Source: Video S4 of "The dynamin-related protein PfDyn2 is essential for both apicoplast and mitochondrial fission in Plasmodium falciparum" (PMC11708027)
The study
The authors put PfDyn2, one of three dynamin-related proteins of this malaria parasite, under conditional control (TetR-DOZI-aptamer; the protein is made only when anhydrotetracycline, aTc, is present). They film organelles in blood-stage parasites with and without it.

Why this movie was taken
It is the PfDyn2-deficient (no aTc) half of a pair; Video S3 is the PfDyn2-sufficient control. Parasites are schizonts, the multinucleate dividing stage inside red blood cells, of the line PfDyn2-3HAapt-StrepII-mNeonGreen-Tom22. mNeonGreen-Tom22 labels the mitochondrion, apparently shown in magenta. Left: fluorescence over transmitted light (grey). Right: fluorescence alone. It is a 3D rendering of live AiryScan confocal stacks; the methods give one time point every 20 min over 13 h, but the length of this clip is not stated. The printed clock is too small to read here. A scale bar is printed (apparently 1 µm in the last frame); its length differs between first and last frames, so the magnification of the view changes.

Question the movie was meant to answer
What happens to the shape, extent and number of separate pieces of the mitochondrion over time in schizonts lacking PfDyn2?

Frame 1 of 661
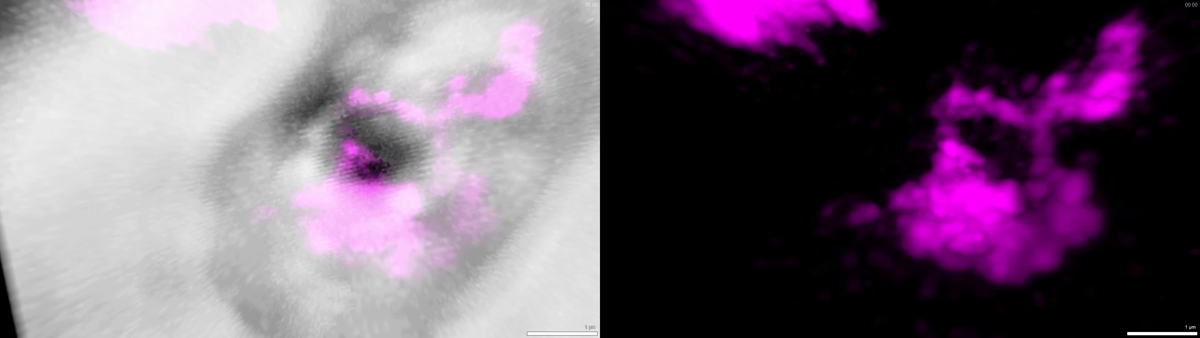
This malaria parasite, dividing inside a red blood cell, has a single mitochondrion that it must share among all its daughters. In *P. falciparum* generally, that mitochondrion elongates and branches while the nuclei multiply, then is cut up only near the end of segmentation, so that each merozoite inherits one piece. Dynamin-related proteins typically assemble around membrane necks and use GTP to constrict them, which makes PfDyn2 a candidate for the cutting step. Without aTc the parasite should make little PfDyn2, so the test is whether branches still form and whether they separate. Tom22 sits in the outer mitochondrial membrane, so its mNeonGreen tag outlines the organelle.

The mitochondrion is already large and branched: a thick, lobed mass connects through thin strands to an arm reaching outward, and these strands loop around a dark body, probably the hemozoin crystal in the digestive vacuole. Most of the label looks continuous, consistent with a schizont before mitochondrial division. One small, dim piece lies apart from the main mass, but it may be joined by a tubule too thin or faint to resolve, so it is not evidence of fission. The bright signal at the edge of the field probably belongs to a neighbouring parasite.

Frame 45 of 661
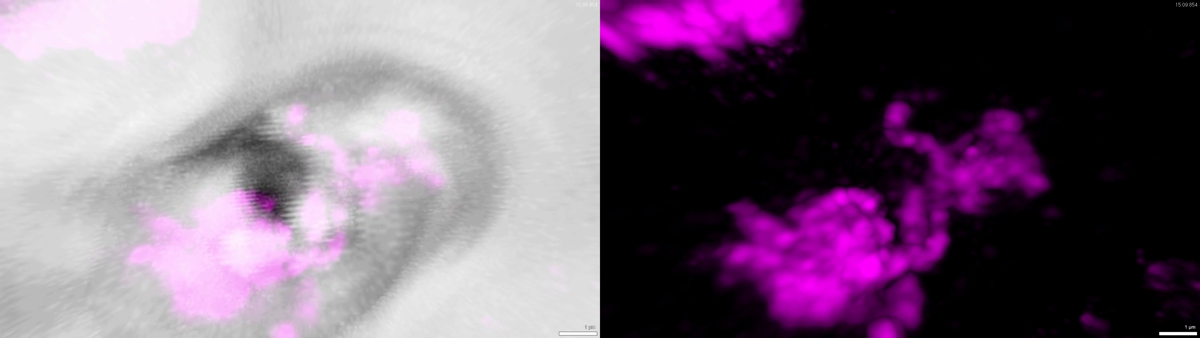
The mitochondrion is being remodelled into a more branched network, with no convincing division into pieces. The change came in a single recorded time step; the later shift in size and angle is the viewpoint moving, not the organelle. The main mass, previously compact and lobed, now sends out finger-like branches on the side where the dim outlying piece lay, which favours that piece having been part of the network. The far arm has broadened into a fan, still joined to the mass by a curved tubule.

The strand that ran around the dark body now appears to end in a bulbous tip, so the loop has opened on that side. A local break, retraction or a bridge too thin to resolve could explain this, and it need not separate anything. Branching and tubule movement therefore continue under PfDyn2-deficient conditions, as expected if PfDyn2 is not needed for growth. At this stage the control might also be undivided, so a fission defect cannot yet be judged.

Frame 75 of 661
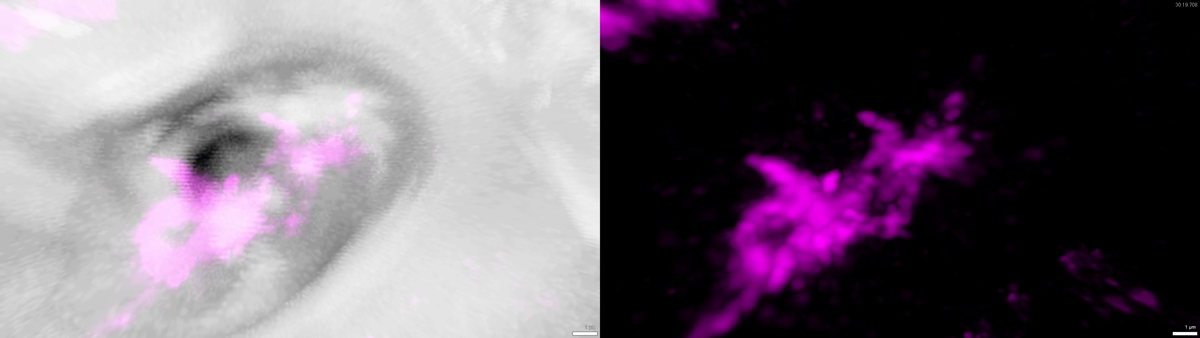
The mitochondrion has spread into a longer, more open network and still reads as one connected organelle. The compact mass has loosened around a label-poor gap. It now sends one thick branch past the dark body and a tapering tail toward the opposite end of the parasite, although the earlier view may have foreshortened or cropped part of that tail. Most of this remodelling appears in one step early in the interval; after that the organelle keeps its form while the view turns and zooms.

Between the main mass and the far arm, fine strands now border small gaps, so the two halves are joined by a lattice rather than mainly a curved tubule. The opened loop noted earlier therefore did not separate the arm. Spreading of this kind probably carries mitochondrial membrane toward future daughters. Elongation and branching still proceed under PfDyn2-deficient conditions, and the surrounding faint specks are no brighter than background, so they are not evidence of fission.

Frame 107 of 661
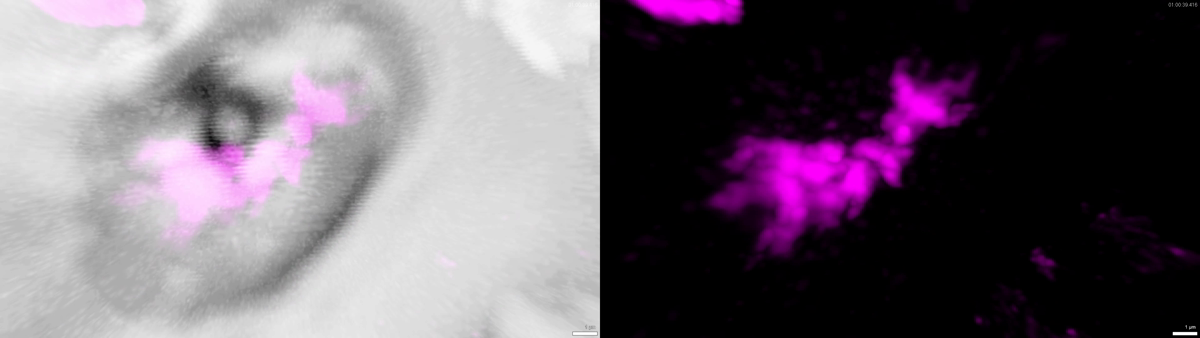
The mitochondrion's connection between its two halves narrows and then fills out again, so this thinning did not end in lasting division. In the first of two abrupt changes, the lattice collapses: the main mass draws into a lobed cluster beside the hemozoin, and the far arm stays linked only by a slender strand with a side branch trailing from it. The gap at the neck is near the limit of what can be resolved. That shape then holds while the view shifts, until a second change leaves a thick, beaded bridge running past the dark body to the arm. The side branch is no longer distinct and may have folded into the bridge, although overlap from the new angle could exaggerate its thickness.

Mitochondrial membrane is probably being redistributed along tubules, with narrowing but no final cut; brief separation and re-fusion cannot be excluded. The neighbouring parasite's label brightens too, so brightness here is not evidence of growth.

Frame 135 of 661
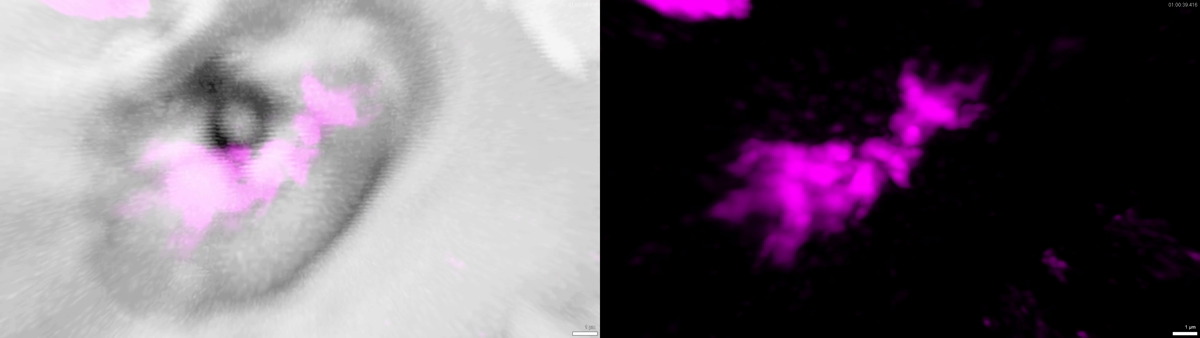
The mitochondrion shows no new remodelling here: it remains one connected organelle, with the main mass beside the hemozoin joined to the branched far arm by the beaded bridge. Every lobe and finger keeps its shape and its place relative to the others. The whole parasite and its neighbour shift together, so this is a small change of view. The printed clock also looks unchanged, so this is probably a single recorded time point being held, and the stillness says nothing about how stable the bridge is.

The bridge consists of rounded swellings separated by narrower waists, with fainter label still running through the waists. Such beading could be membrane bunched along a tubule, overlapping branches, or sites that might later constrict. Without a waist opening into a clear gap, it is not evidence of fission, nor yet of a fission block caused by PfDyn2 loss.

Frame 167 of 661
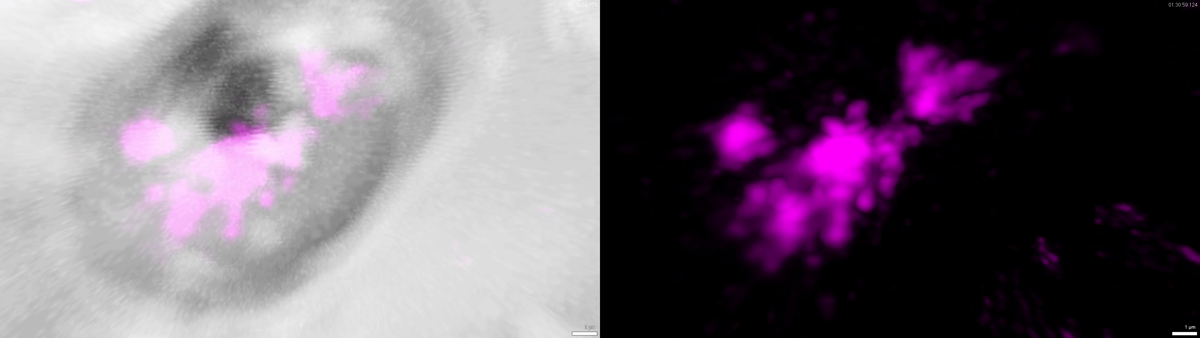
The mitochondrion rearranges in two steps, and for the first time a large, bright part of it looks detached. In the first step its branches gather into a dense mass beside the hemozoin, the bridge to the far arm thins to a chain of small beads, faint streaks spread on the side away from the arm, and a small two-lobed piece stands out over the hemozoin, set off from the mass only by a dim crease. That arrangement is then held as one time point. In the second, about 15 min later, the mass opens into a bright core with short bud-like lobes and a dimmer branched region, the far arm fans out again, and a larger rounded body lies apart, on the opposite side of the hemozoin from the arm.

This body lies where the faint streaks were, so membrane probably swelled a branch already there, although the sampling is too coarse to exclude an origin in the two-lobed piece. It could be a fission product, made by residual PfDyn2 or another mechanism, or a swollen branch tip on an unresolved tubule. Label in the gap falls to about an eighth of the body's peak, so whether it stays apart matters more than this one view. At the arm's neck about a quarter remains, so that neck is thin but not convincingly cut.

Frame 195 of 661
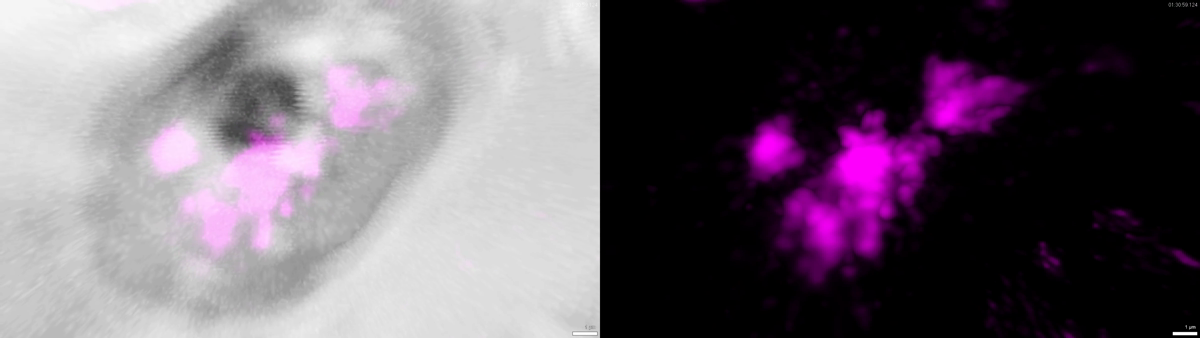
The mitochondrion does not visibly remodel here: the bright core, its bud-like lobes, the dimmer branched region, the fanned arm and the outlying body all keep their forms and neighbours while the view tilts slowly. The clock again looks unchanged, so this is probably one time point being held, and it cannot show whether the outlying body stays apart or rejoins.

The tilt does test the gap in space. The outlying body remains separated from the core, and the faint tongue of label reaching from the core toward it shortens without meeting it. That makes a real gap in resolvable label more likely than a chance viewing angle, although a tubule too thin or poor in Tom22 to detect could still join them. By contrast, small beads still lead from the core almost to the arm's base, so that neck remains ambiguous. The dim region's more compact outline comes from the tilt and is not evidence of retraction.

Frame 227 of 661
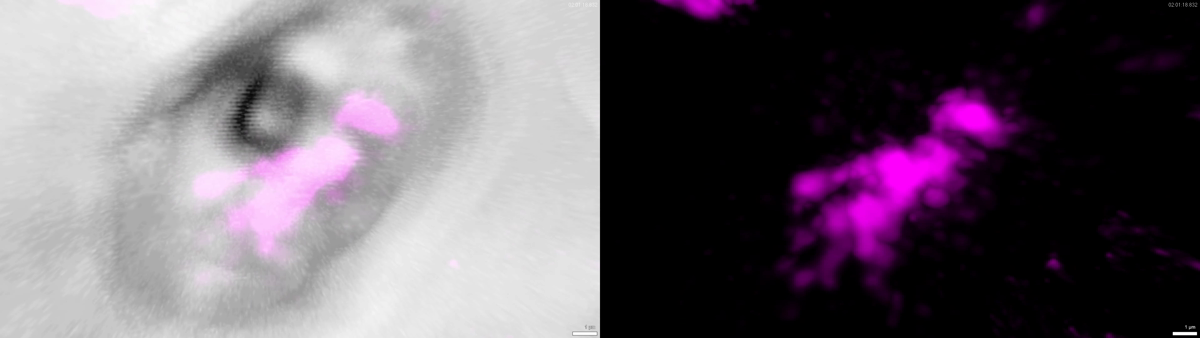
The outlying body is now linked to the main mitochondrion again, so its apparent detachment did not become lasting division. In a first step it stretches into a curved branch whose thinning inner end reaches the core, while the far arm draws in from a fan to a compact lobe. After a hold, a second step leaves a smaller swelling at the tip of a beaded branch, and the core extends into a thick bar toward the arm. The gap noted earlier was therefore probably an unresolved tubule or a brief separation followed by fusion. The coarse sampling cannot distinguish these.

Membrane probably flows between tips and core along the tubules, producing swellings and narrow necks without a lasting cut. The arm is still set off by a narrow, dimly labelled neck, so it is now the likeliest separate piece, but not a proven one. Branch remodelling continues with little PfDyn2; whether final division fails still depends on later stages.

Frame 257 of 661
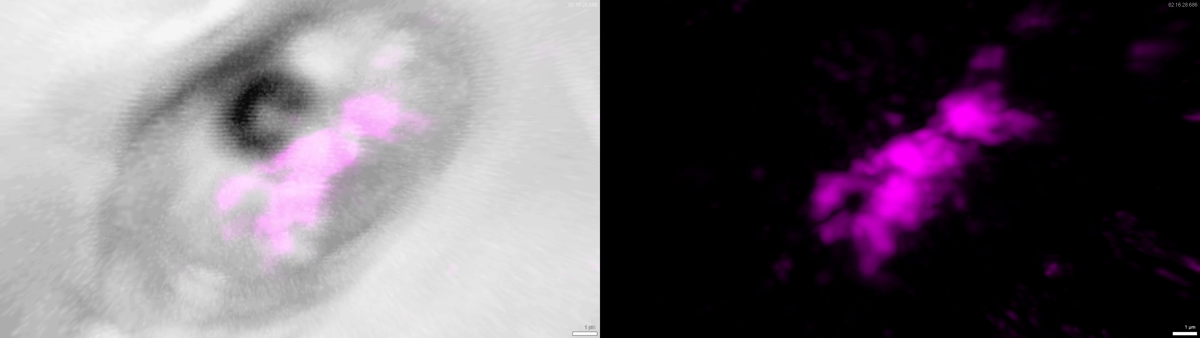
The mitochondrion reorganises again in a single recorded step after a long hold, staying largely connected while its branches shift toward the far arm. That arm, last seen as a compact lobe, now sends a tapered finger sideways and a small piece outward, joined to it by only a faint strand. At the opposite end the fine, dim branches are mostly gone. The beaded branch and its swollen tip now lie closer to the core, curving around a small label-poor gap, probably through retraction or folding, although dim branches could also have fallen below detection.

Signal now runs nearly continuously from core to arm, with only a slight waist. This weakens my earlier suggestion that the arm was the likeliest separate piece, though overlap or re-fusion could also close the neck. Tubules thus still extend and withdraw with little PfDyn2. The small outward piece is the new candidate fragment, but it could equally be a branch tip on a thin tubule.

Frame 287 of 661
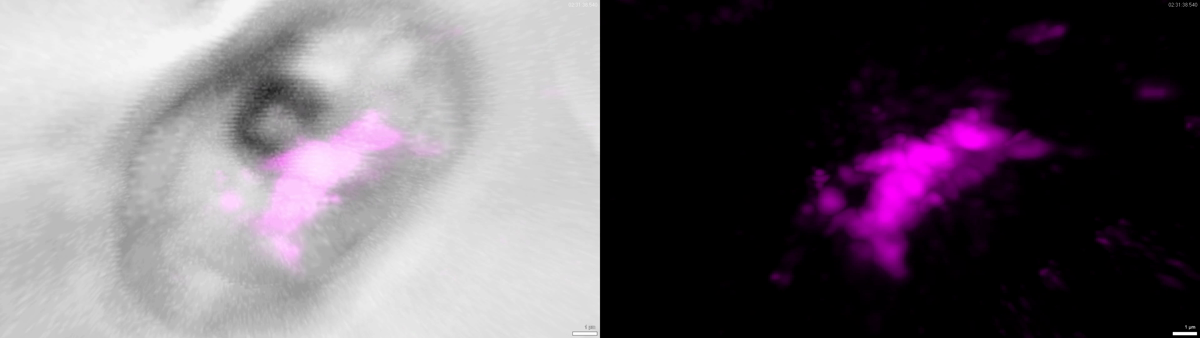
The mitochondrion consolidates into a thicker, more continuous bar in one step after a long hold, so its narrow waist did not become a cut. The core and far arm now merge alongside the hemozoin with bright label throughout, while the arm keeps its tapered sideways finger. The small outward piece is gone, leaving only a faint tip near its former base. It was therefore probably a retracting branch rather than a lasting fragment, although it could have dimmed or left the imaged depth.

At the opposite end, the curved branch has thinned into a small round body and a few specks, with a faint strand still reaching toward the core. This could be a bead on a fine tubule or a newly released piece, and it is now the candidate to follow. The whole parasite also shifts slightly, so overlap may exaggerate the bar's thickness. The pattern remains one of membrane moving between branches and core under PfDyn2-deficient conditions, without proven fission.

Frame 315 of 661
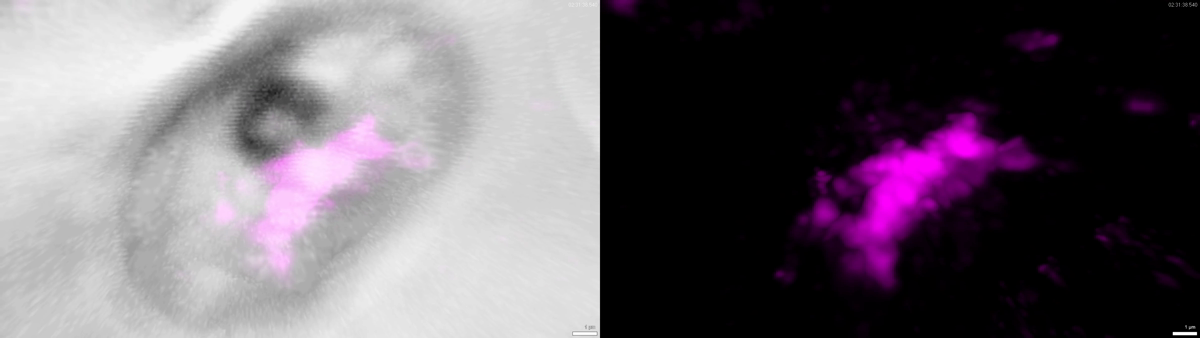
The mitochondrion does not visibly remodel here. The thick bar beside the hemozoin, the tapered finger of the arm and the small round body at the opposite end all keep their neighbours while the view tilts slowly. The clock again looks unchanged, so this is probably one time point being held, and it says nothing about how long these connections last.

The tilt does test them in space. Core and arm stay joined by bright label from each angle, with only a shallow dip between them, so their merger is less likely to be just overlap, although the tilt is too small to exclude closely packed, separate lobes. The round body now lies almost against the core's side branches, its gap narrowed by the change of angle rather than by movement. That makes it a weak candidate for a released fragment; a bead on a fine tubule fits equally well. No fission is shown, but neither is a block, because the stage at which division should occur may not have arrived.

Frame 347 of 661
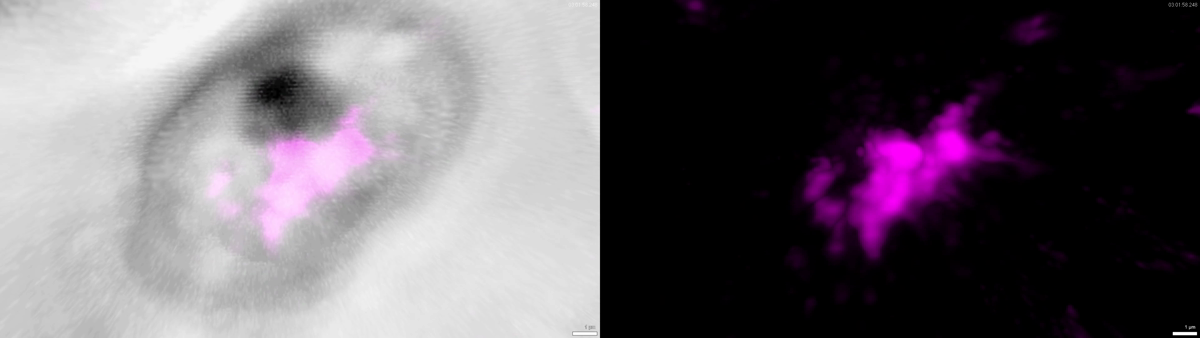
The mitochondrion narrows in outline between core and arm, then broadens there again in a second step, but this junction never comes close to a cut: its dimmest point still holds roughly two-thirds of full display brightness. In the first step the thick bar resolves into a core and a rounded arm lobe, with a small side lobe beside the waist, and the core's lower end splits into paired fingers. The round body at the opposite end fades to a dim patch. After a hold, label bridges the waist broadly, the arm sends a thin new process outward, and a dim, beaded cluster stands beside the core where the round body had been.

Label returning to the same place suggests that body and cluster are parts of one branch on faint tubules, which dimmed or left the imaged depth for a time point; a separate piece remains possible, because the link is less than half as bright as the cluster. The shallow waist may be real narrowing, or two lobes that overlap less as they shift. It is therefore weak evidence that constriction can proceed with little PfDyn2, and whether the final cut can remains untested.

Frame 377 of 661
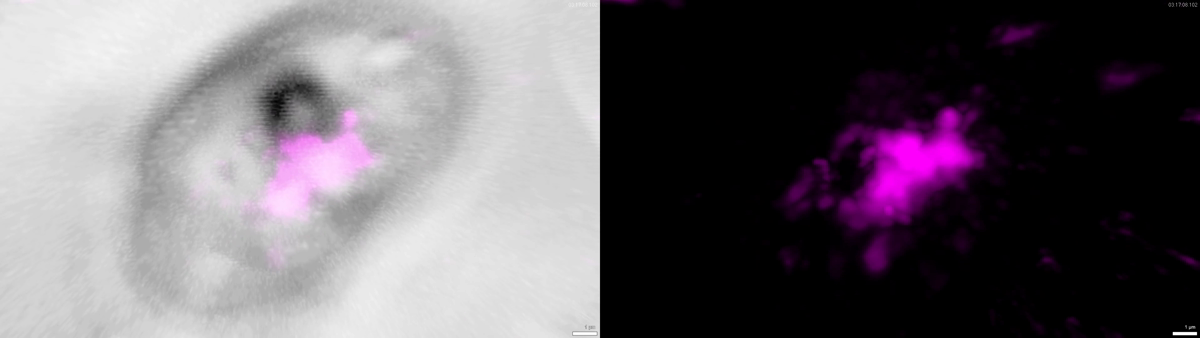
The mitochondrion draws inward again in a single recorded step after a long hold, with core and arm fusing into one compact, bright mass beside the hemozoin. The waist between them is filled, and the arm's thin outward processes have mostly withdrawn, leaving a short stub with a rounded knob.

The dim cluster noted beside the core now looks like part of a fine beaded loop, arching from the core around a label-poor space. This favours branches on faint tubules over a separate piece, although the loop is not continuous throughout. The core's lower finger has gone, and a small dim body lies just beyond its former place, across a gap. It could be the finger's swollen tip on a thinned neck or a released fragment, so it becomes the new candidate.

The hemozoin now looks ring-like, probably from a focus shift, which could also alter how faint branches appear. Most membrane remains in one mass, without proven fission.

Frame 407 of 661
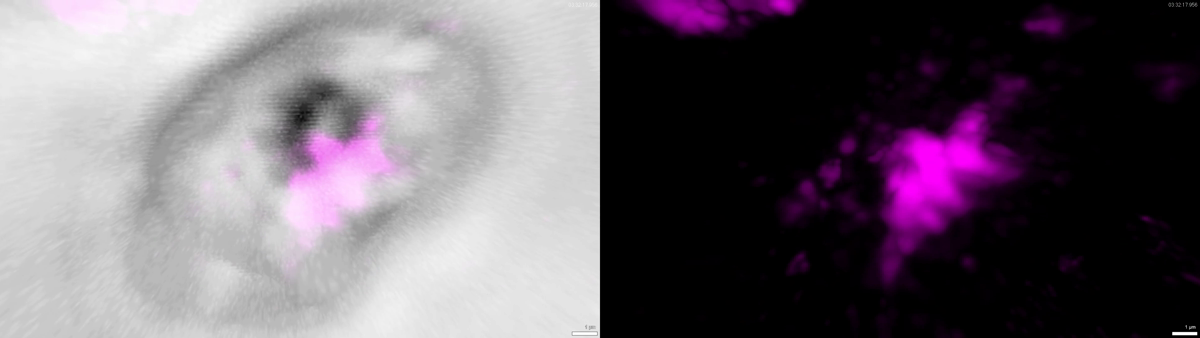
The mitochondrion re-extends from its compact mass in a single recorded step after another long hold, and the candidate fragment beyond the core appears to rejoin it. A tapering tail now runs from the core's lower end into the place where that dim body lay. It was therefore probably a swollen tip on a thinned neck, although brief separation followed by fusion fits too. At the other end, the arm's knobbed stub lengthens into a finger past the hemozoin, and beside it a broad process fans sideways.

The fine beaded loop has meanwhile lost its visible arch: only a scatter of small, dim bodies remains inside the parasite, across a wider gap from the core. They could be beads on tubules too thin to resolve, or small released pieces, so they are the ones to follow. Most bright label remains in one connected mass. With little PfDyn2, branches keep extending and withdrawing, without an even partition into daughter-sized pieces so far.

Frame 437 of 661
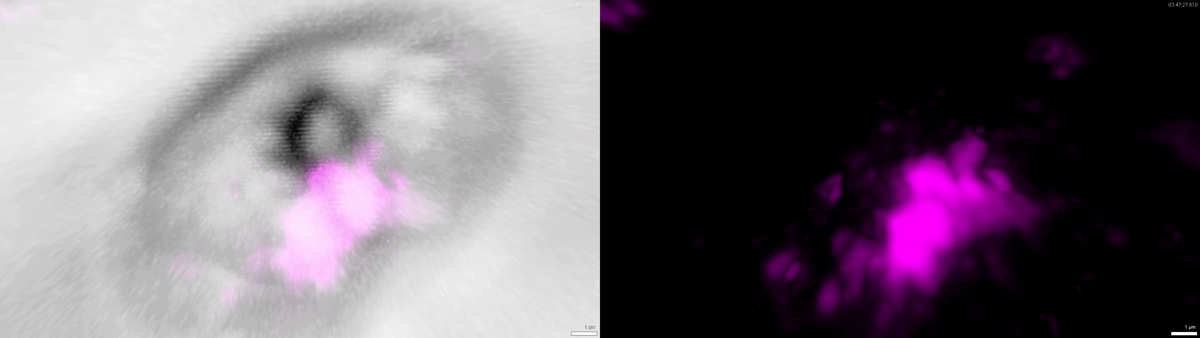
The mitochondrion gathers more membrane toward the core's lower end in a single recorded step after a long hold, while remaining largely one bright, connected mass. The tapering tail is replaced by a broad, blocky lobe, probably because membrane flowed into it or the tail folded back. On the arm side, the finger past the hemozoin shortens and dims, and the sideways process spreads as a diffuse sheet with a small knob beside it. Only a shallow crease separates the core's two main lobes, so no cut is shown there.

The scattered small bodies have rearranged rather than simply drifting away. Several now lie beyond the core's lower end, with dim branches reaching toward them, while one stays apart nearer the hemozoin. This favours beads on fine tubules for the lower group, although released pieces lying close by remain possible. The hemozoin ring is sharper, so a focus shift may contribute. Remodelling continues with little PfDyn2, still without clear division into similar-sized pieces.

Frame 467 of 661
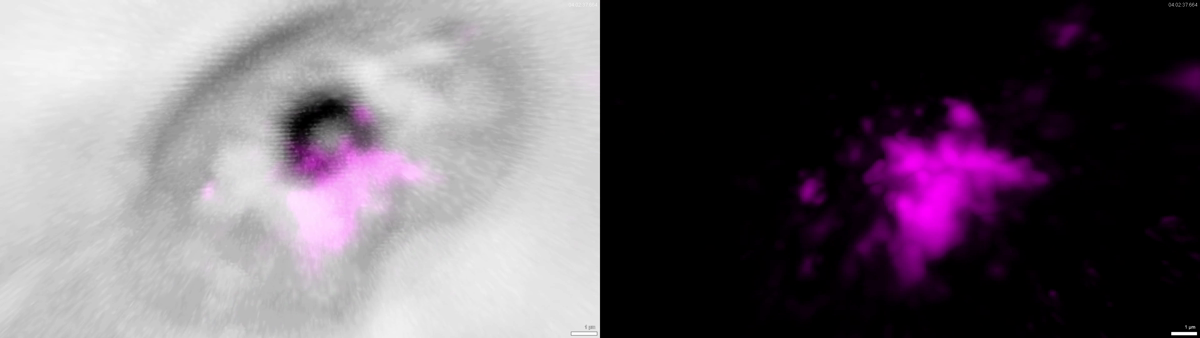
The mitochondrion redistributes its membrane from two thick lobes into a mass with many short lobes beside the hemozoin, again in a single recorded step after a hold. The shallow crease between the core lobes is gone, so it did not deepen into a cut. Short lobes now spread from the bright centre: some overlie the hemozoin, the arm's diffuse sheet sharpens into a tapered finger, and the blocky lower lobe narrows to a tail. In normal schizonts the still undivided, branched mitochondrion reaches into the forming merozoite buds before it is cut [PMC7302870]; this shape could be a version of that, but it is too irregular to assign a stage.

The dim bodies beyond the core's lower end have largely vanished, probably through withdrawal or loss from the imaged depth, since the hemozoin and parasite outline also change. A body near the place of the isolated one is brighter and still lies across a clear gap. If it is the same body, it is now the strongest candidate fragment, although a fine tubule could still connect it.

